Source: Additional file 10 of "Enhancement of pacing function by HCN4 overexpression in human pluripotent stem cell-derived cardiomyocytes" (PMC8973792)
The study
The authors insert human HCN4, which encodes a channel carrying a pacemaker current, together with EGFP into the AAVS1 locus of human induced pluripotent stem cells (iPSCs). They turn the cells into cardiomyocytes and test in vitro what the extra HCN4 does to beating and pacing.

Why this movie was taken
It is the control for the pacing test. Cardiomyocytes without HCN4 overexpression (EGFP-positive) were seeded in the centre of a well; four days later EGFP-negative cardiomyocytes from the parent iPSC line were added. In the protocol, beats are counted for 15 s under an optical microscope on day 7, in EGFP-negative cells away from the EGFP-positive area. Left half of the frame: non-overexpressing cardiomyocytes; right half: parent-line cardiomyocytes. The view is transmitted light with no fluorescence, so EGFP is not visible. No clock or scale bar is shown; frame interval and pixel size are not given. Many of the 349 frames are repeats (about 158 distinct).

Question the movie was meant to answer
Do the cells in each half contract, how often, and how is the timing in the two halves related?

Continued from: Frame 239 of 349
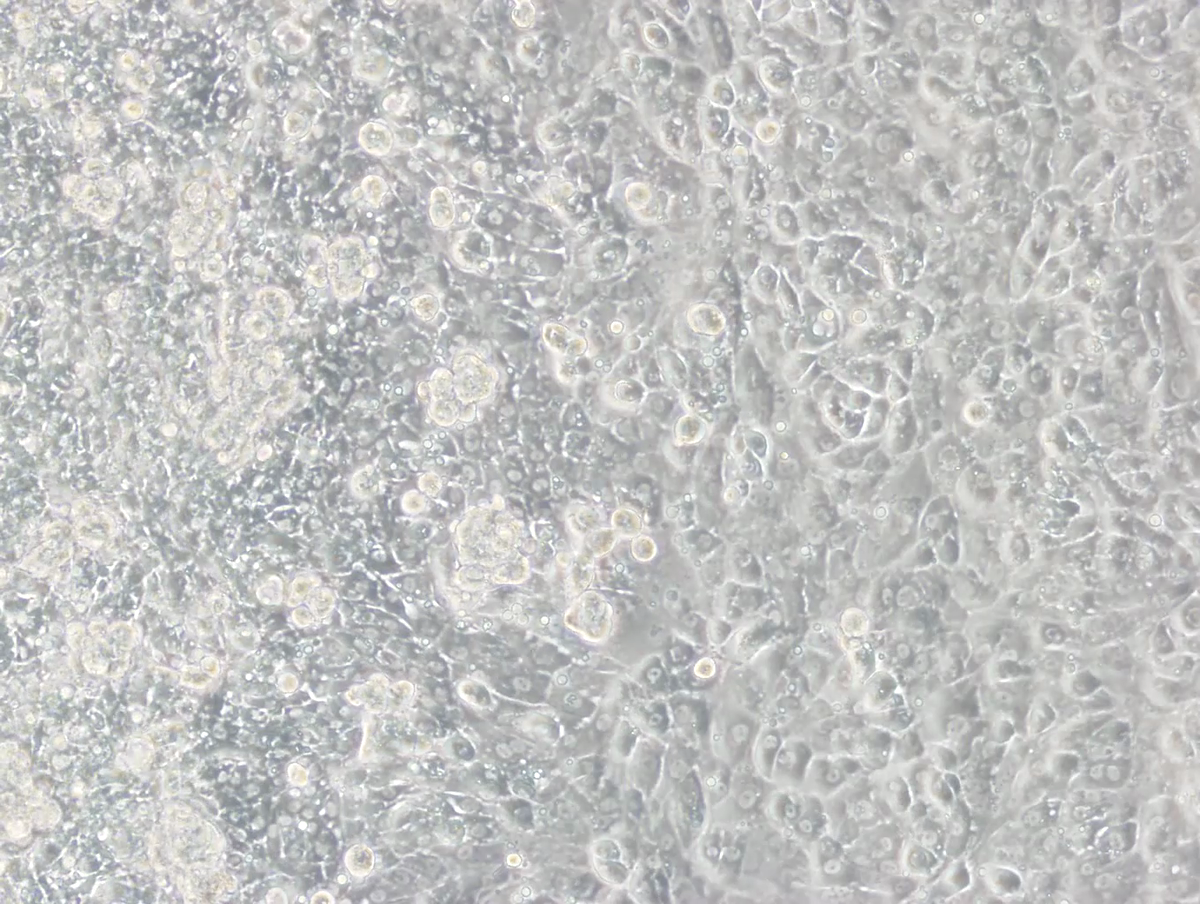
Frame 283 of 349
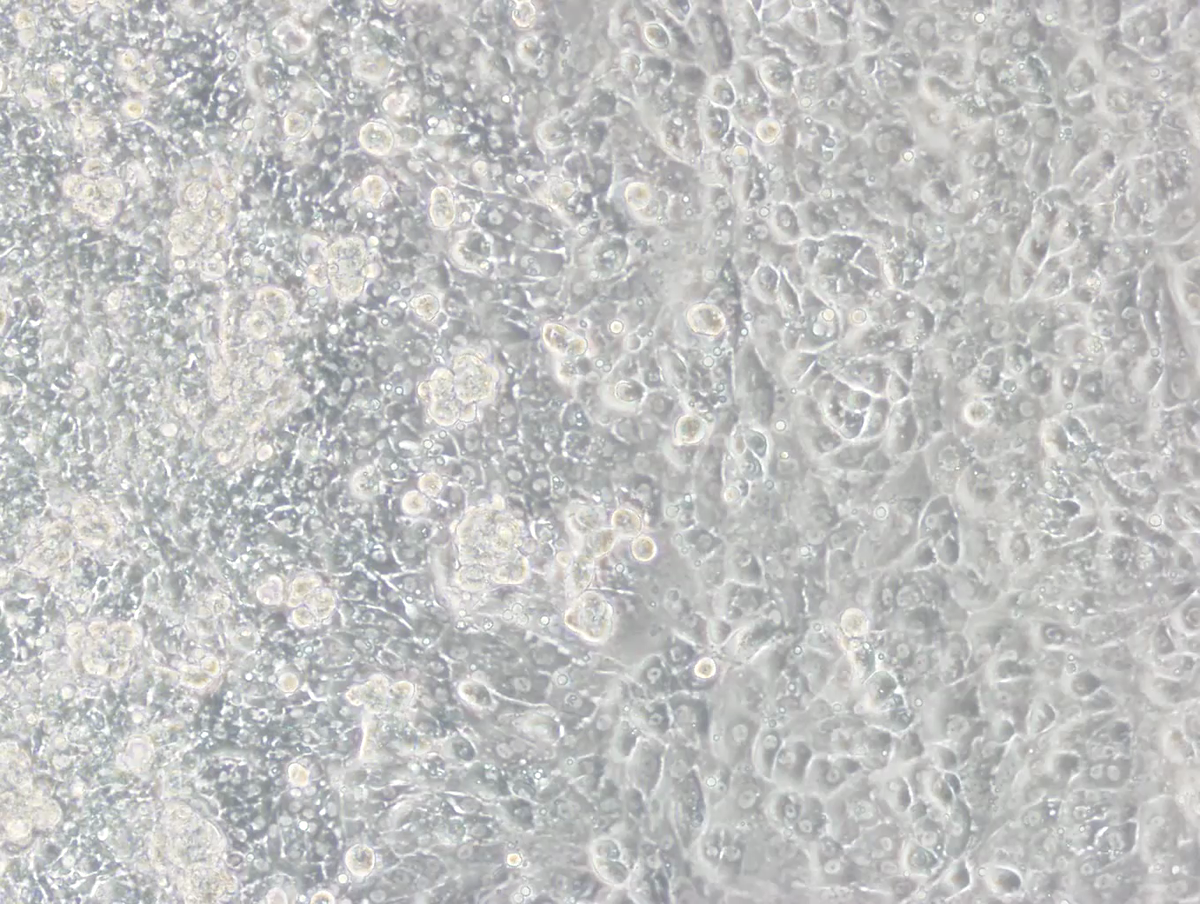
Both populations are in diastole again. A small residual displacement on the dense EGFP-seeded side fades by about frame 251, and its clusters and rounded cells then keep their resting places, as do the parent-line borders and nuclei. Calcium is presumably low and cross-bridges detached, while native pacemaker currents could be bringing the membrane back to threshold.

This is the third quiet stretch to follow a complete beat, and all three occupy similar numbers of frames, which fits regular, slow beating with a long diastole. If the spacing of the onsets holds, the next beat should begin near frame 283 to 290 and appear in both halves, a direct test of a shared rhythm. The parent-line cells again show no extra beat of their own during the rest. Repeated frames still prevent a rate in real time.

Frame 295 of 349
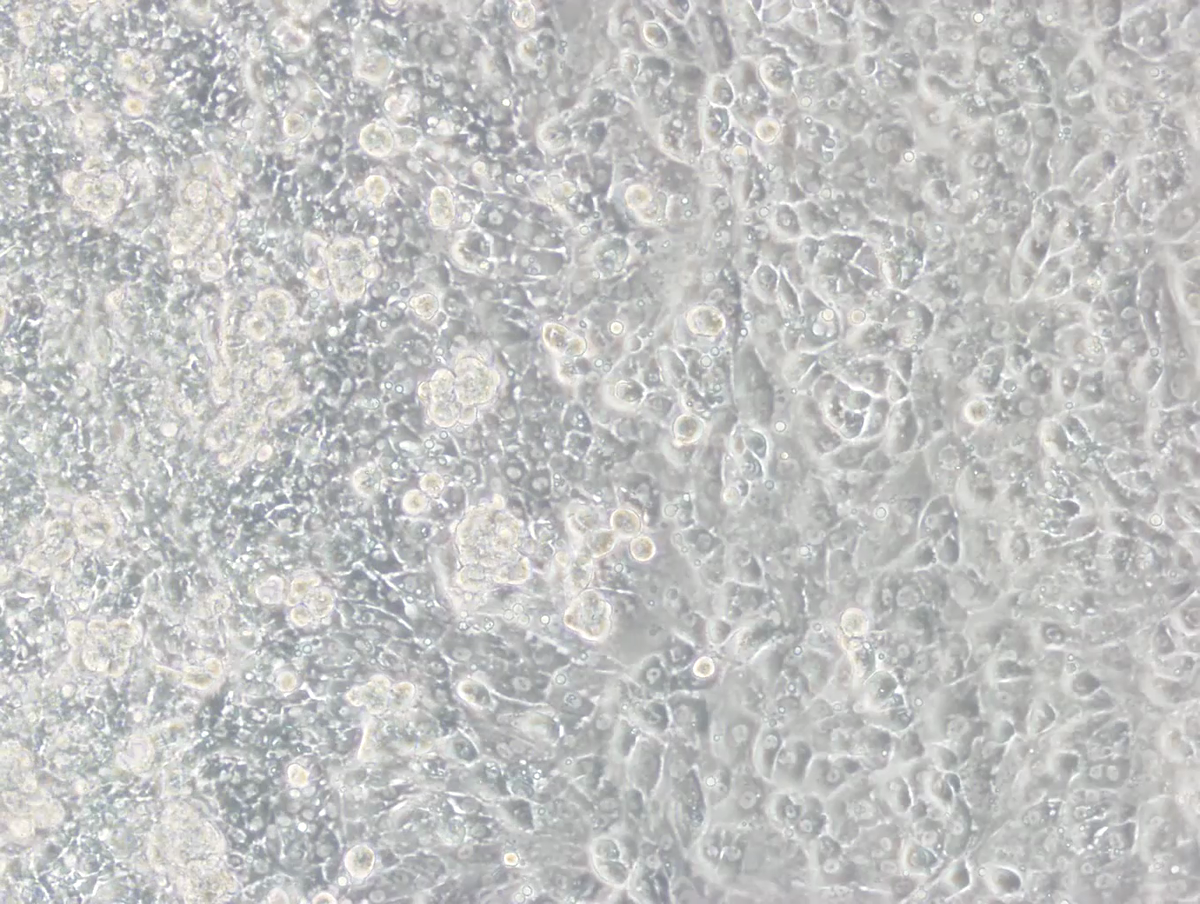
A fourth beat begins, close to the predicted time. By frame 290 nearly all of the dense EGFP-seeded side has shortened, with clusters and rounded cells converging on its inner margin, and more than a third of the parent-line area is displaced as well. These positions then hold through frame 295, mainly because the frames repeat.

The order is the same as before: the dense side is fully engaged while the parent-line monolayer is only partly so. A lag of this kind, repeated beat after beat, fits an impulse spreading from the dense side into the parent-line cells, although a thicker layer could also show its movement earlier. The onset confirms a regular, slow rhythm, consistent with spontaneous pacemaking without added HCN4, though the movie cannot show which current drives it.

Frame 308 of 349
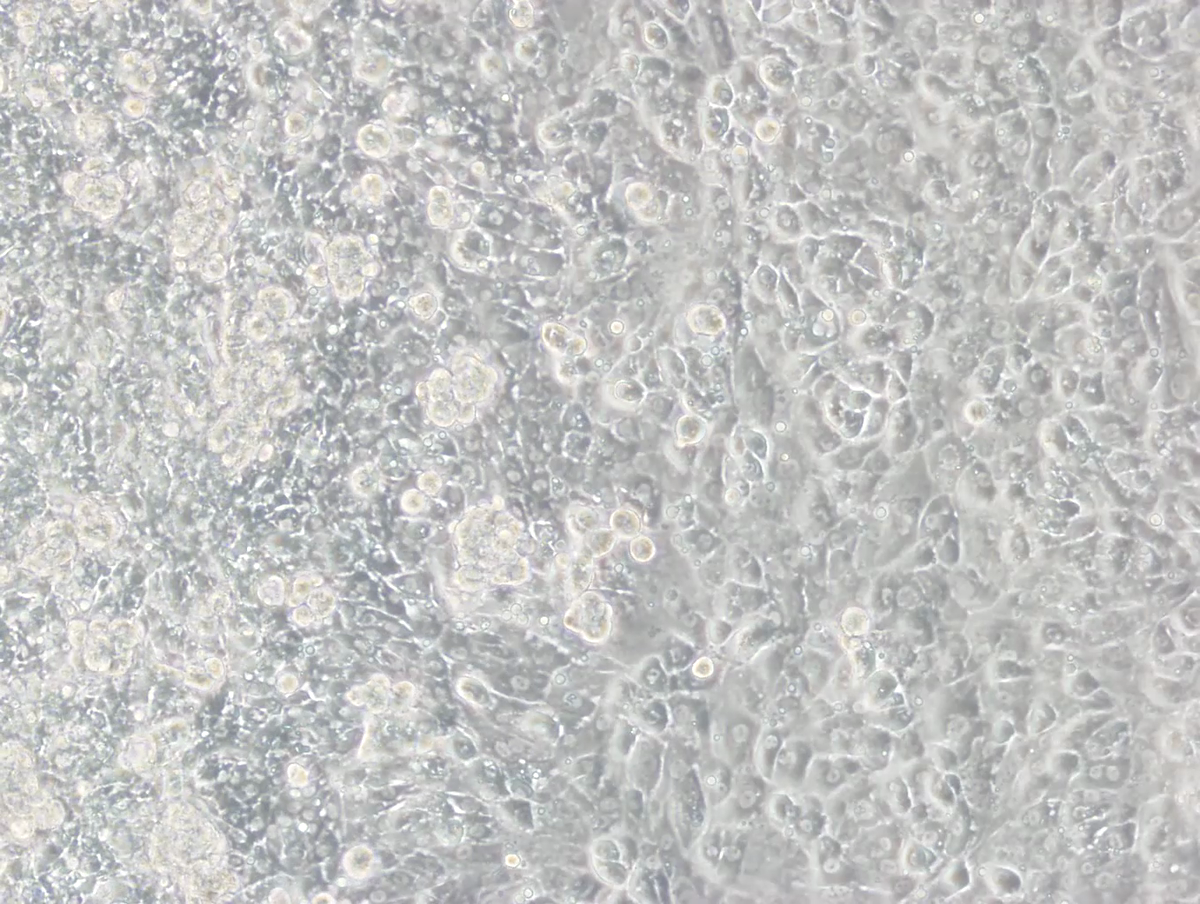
The fourth beat reaches its peak in both populations. By frame 296 about three quarters of the parent-line area is displaced, with the same local directions as in the earlier beats, so the monolayer has caught up with the dense EGFP-seeded side. By frame 302 the parent-line cells are just past their peak. Cells near the boundary on the dense side start to move away from it, while deeper clusters stay shifted toward it, and these positions hold through frame 308.

The convergence is thus starting to move from the inner margin into the dense interior, as it did in each earlier beat. The two steps look like a repeatable part of one contraction: first the whole field shortens, then the margin yields to a deeper layer that is still pulling. Recoil has not yet begun, so the beat is still in progress.

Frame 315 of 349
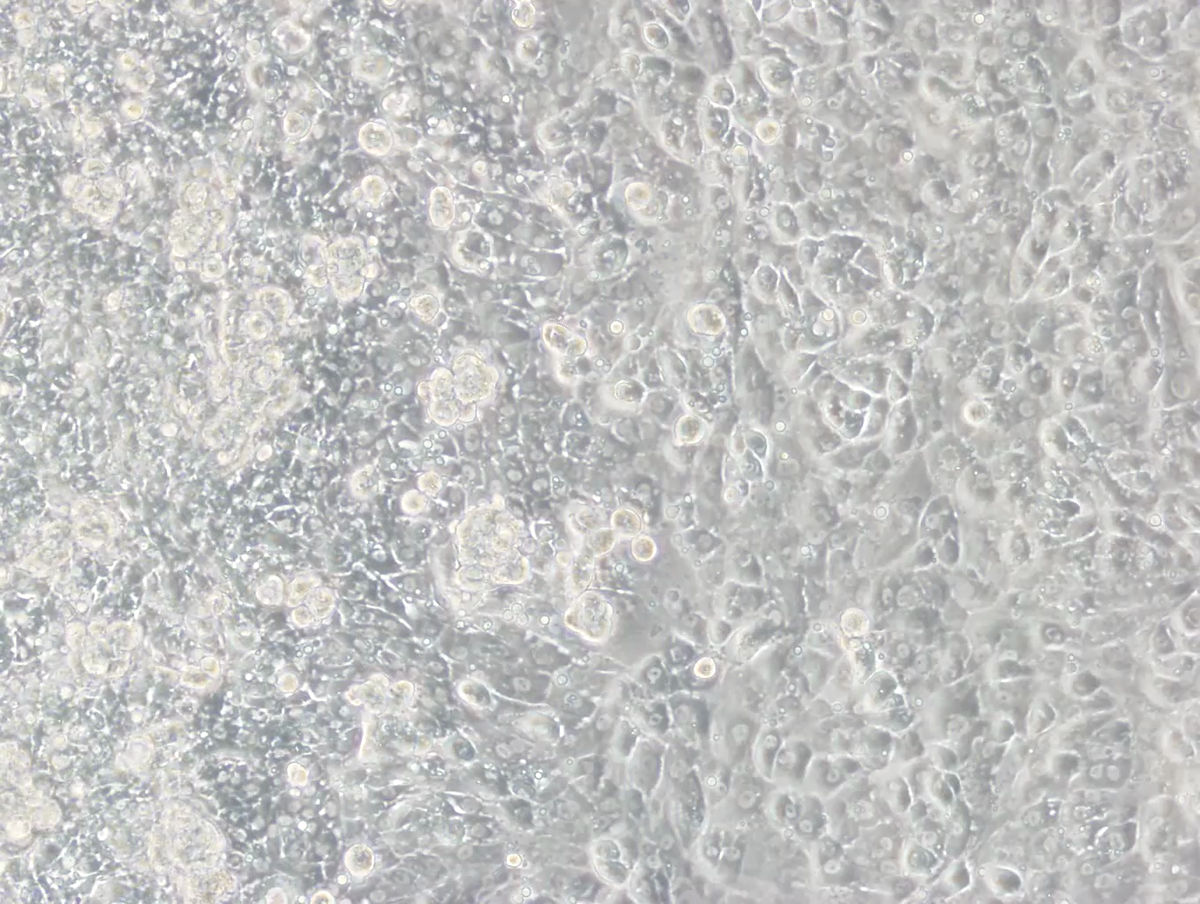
Both populations relax, which completes the fourth beat. By frame 309 the parent-line cells have released most of their shortening, while the inner margin of the dense EGFP-seeded side is pulled strongly away from the boundary toward an interior that is still contracted. By frame 315 the dense side has recoiled too: clusters and rounded cells swing back toward the boundary, leaving only a small displacement, as SERCA and sodium-calcium exchange lower calcium and the layer lengthens.

The parent-line monolayer again lets go before the dense interior, the fourth time in a row. Four beats have now occurred in each half, one for one. Recoil comes about as far after onset as in the earlier beats, which supports a slow, regular rhythm without added HCN4, still without a rate in real time.

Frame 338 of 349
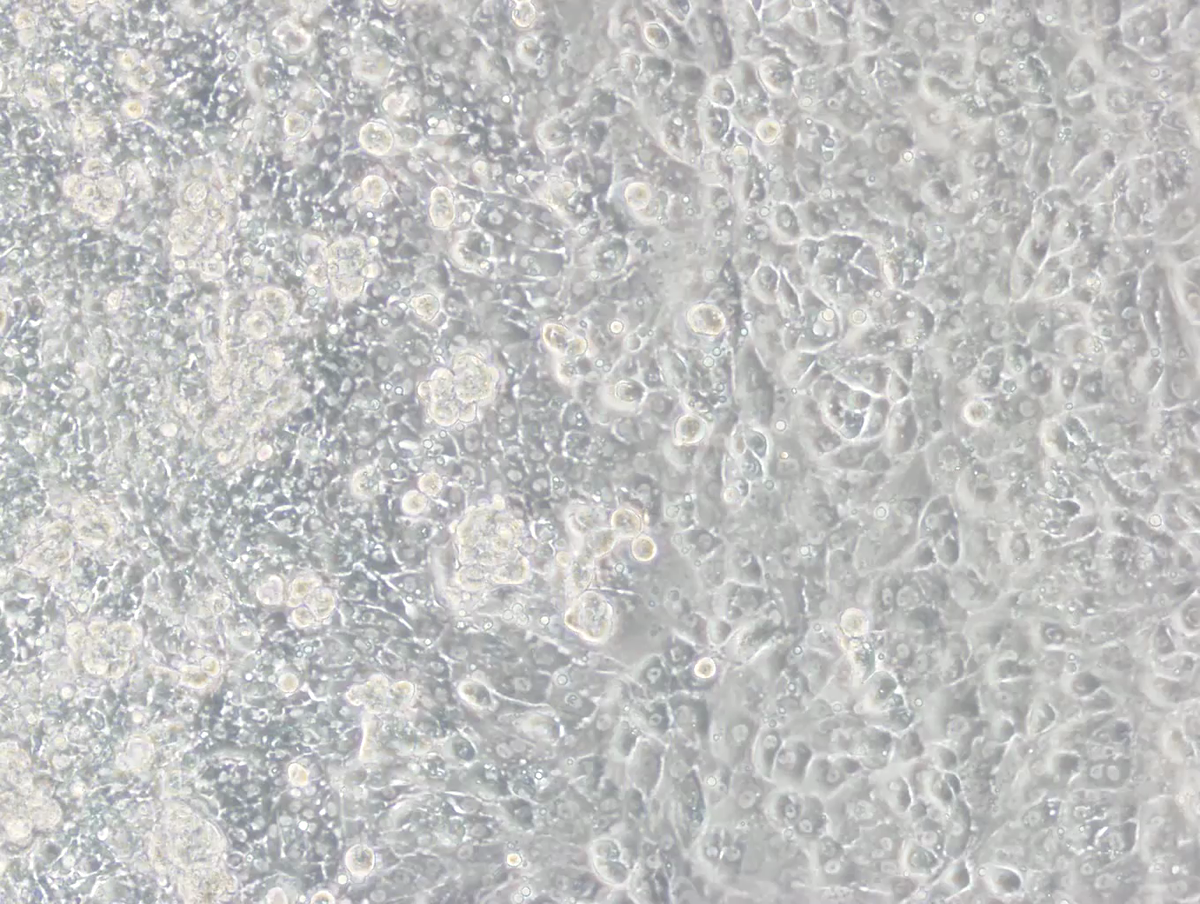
Both populations finish relaxing and return to diastole. The small displacement left on the dense EGFP-seeded side fades by about frame 322, and its clusters and rounded cells then hold their resting places, both at the inner margin and deeper in. The parent-line borders and nuclei also stay in place, with no independent beat.

A quiet stretch has now followed each of the four beats, as expected if calcium is cleared and the membrane then drifts slowly toward threshold. At the earlier spacing, the next onset would fall near frame 365 to 370, after the movie ends, so this rest fits the rhythm without testing it further.

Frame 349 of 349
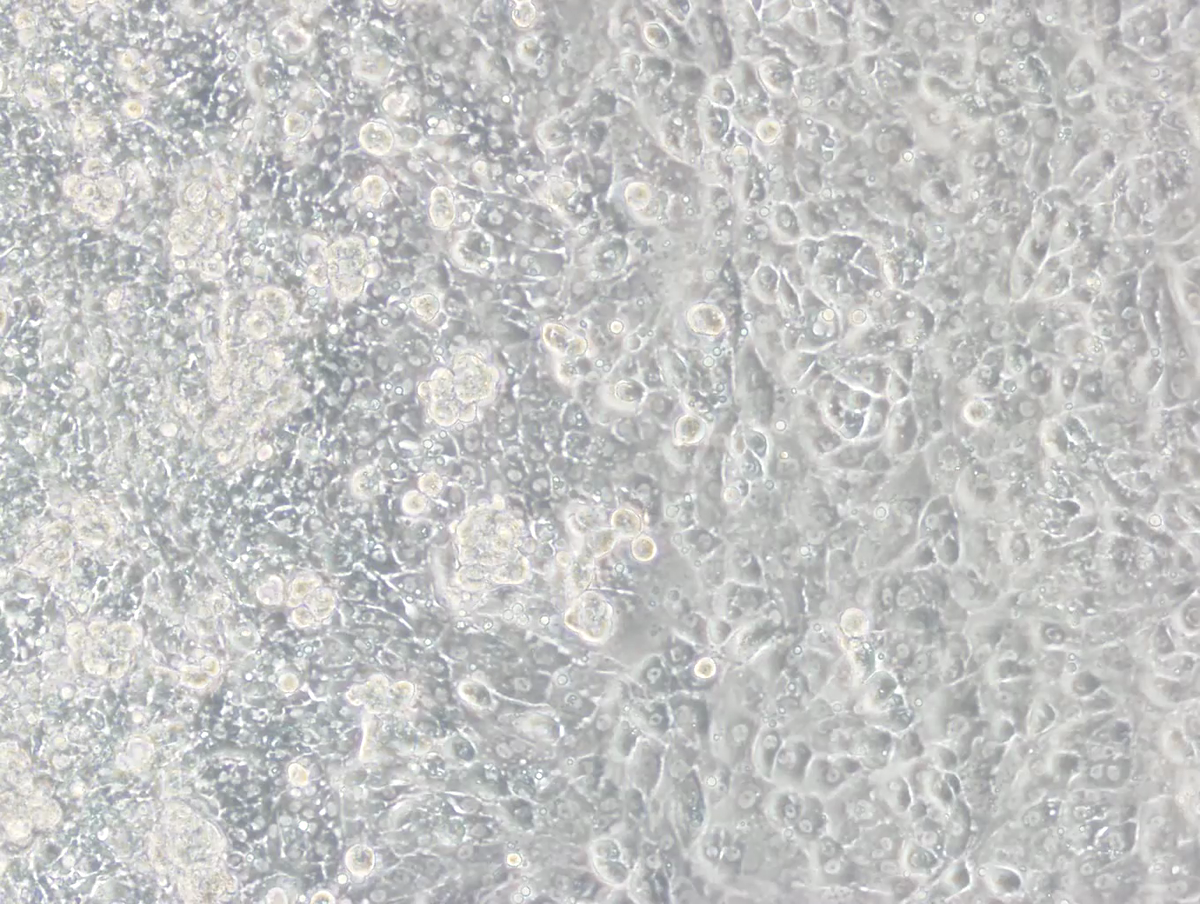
Both populations stay in diastole to the end of the movie. Clusters, rounded cells, borders and nuclei keep their resting places; fine texture becomes slightly different across the whole field, but without displacement, so it is not a contraction. No early fifth beat breaks the rhythm, and the movie ends before the next onset would be due.

Across the movie each half gives four beats, with onsets on the dense side about 79 frames apart, consistent with slow spontaneous pacemaking on native currents. The parent-line cells begin to move at about the same image or one image later and release sooner, every time. As the control, this shows that a culture without added HCN4 also beats as one, so the two populations are probably coupled; what the control rate reflects is the native rhythm. Neither voltage nor calcium was recorded, so the site of the pacemaker remains unproven, and no rate in real time can be given.

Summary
The culture joins two iPSC-derived cardiomyocyte populations, neither with added HCN4. In such cells, inward currents bring the membrane to threshold, calcium release engages myofilaments, and calcium removal by SERCA and sodium-calcium exchange lets them relax. Gap junctions can pass the impulse to neighbours. Here only movement was visible, not voltage, calcium or junctions.

Both halves beat four times, together. Dense-side movement is first seen at frames 54, 129, 206 and 290; the parent-line monolayer joins at the same or the next distinct image and is broadly shortened by 59, 136, 213 and 296. Relaxation is almost complete by about 78, 162, 239 and 315. The movie opens on what is probably the tail of an earlier relaxation. Between beats both halves rest, with no extra beat in either. Parent-line movement is about two thirds as large as on the dense side, takes different directions from cell to cell, is as large far from the boundary as near it, and repeats almost exactly from beat to beat, so it is neither a stage shift nor simply drag from the neighbours. Times are frame numbers only, because the interval is unknown and many frames repeat.

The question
Yes, cells in both halves contract. Each half gives four beats in 349 frames, about 79 frames apart, and the timing is one for one. The dense, EGFP-seeded side moves first, by no more than about one distinct image (6–7 frames, under a tenth of a cycle), most clearly at 129 before 136; the parent-line cells relax first. No rate in beats per minute can be given. Shared timing makes coupling probable, but does not prove that the seeded side is the pacemaker, because in iPSC-cardiomyocyte sheets contraction need not begin in the order of excitation (PMC7511828). As a control, the movie gives the slow shared rhythm without added HCN4. In the paper's companion movie with HCN4-overexpressing cells, the two halves also beat together, at about 38 frames per beat; if both were recorded at the same speed, the control runs at about half that rate.

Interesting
First, movement begins deep in the dense side and reaches the parent-line side last (129 then 136; 206 then 213). This fits an impulse entering from the seeded side, but a thick layer could also show its movement sooner. Confidence is moderate for the order of movement and low for the cause. Optical mapping of voltage across the boundary would test it.

Second, each beat has two phases on the dense side: cells first converge on the inner margin, then the margin is pulled away from the boundary toward the interior (59 then 72, 136 then 149, 226 then 227, 296 then 309). The parent-line cells are already relaxing by then, so the late pull is probably uneven relaxation, not a second beat. Longer action potentials or slower calcium removal in the multilayer could explain it. The pattern is certain, its cause is not; fast calcium imaging at a known frame rate would separate these.

Third, both halves share one rhythm even without added HCN4, so the informative difference from the HCN4 culture is the rate rather than whether the halves are synchronised. Culture age, density and temperature could also change rate. Recording each population alone, and blocking the funny current with ivabradine or the gap junctions, would show which cells set the rhythm.

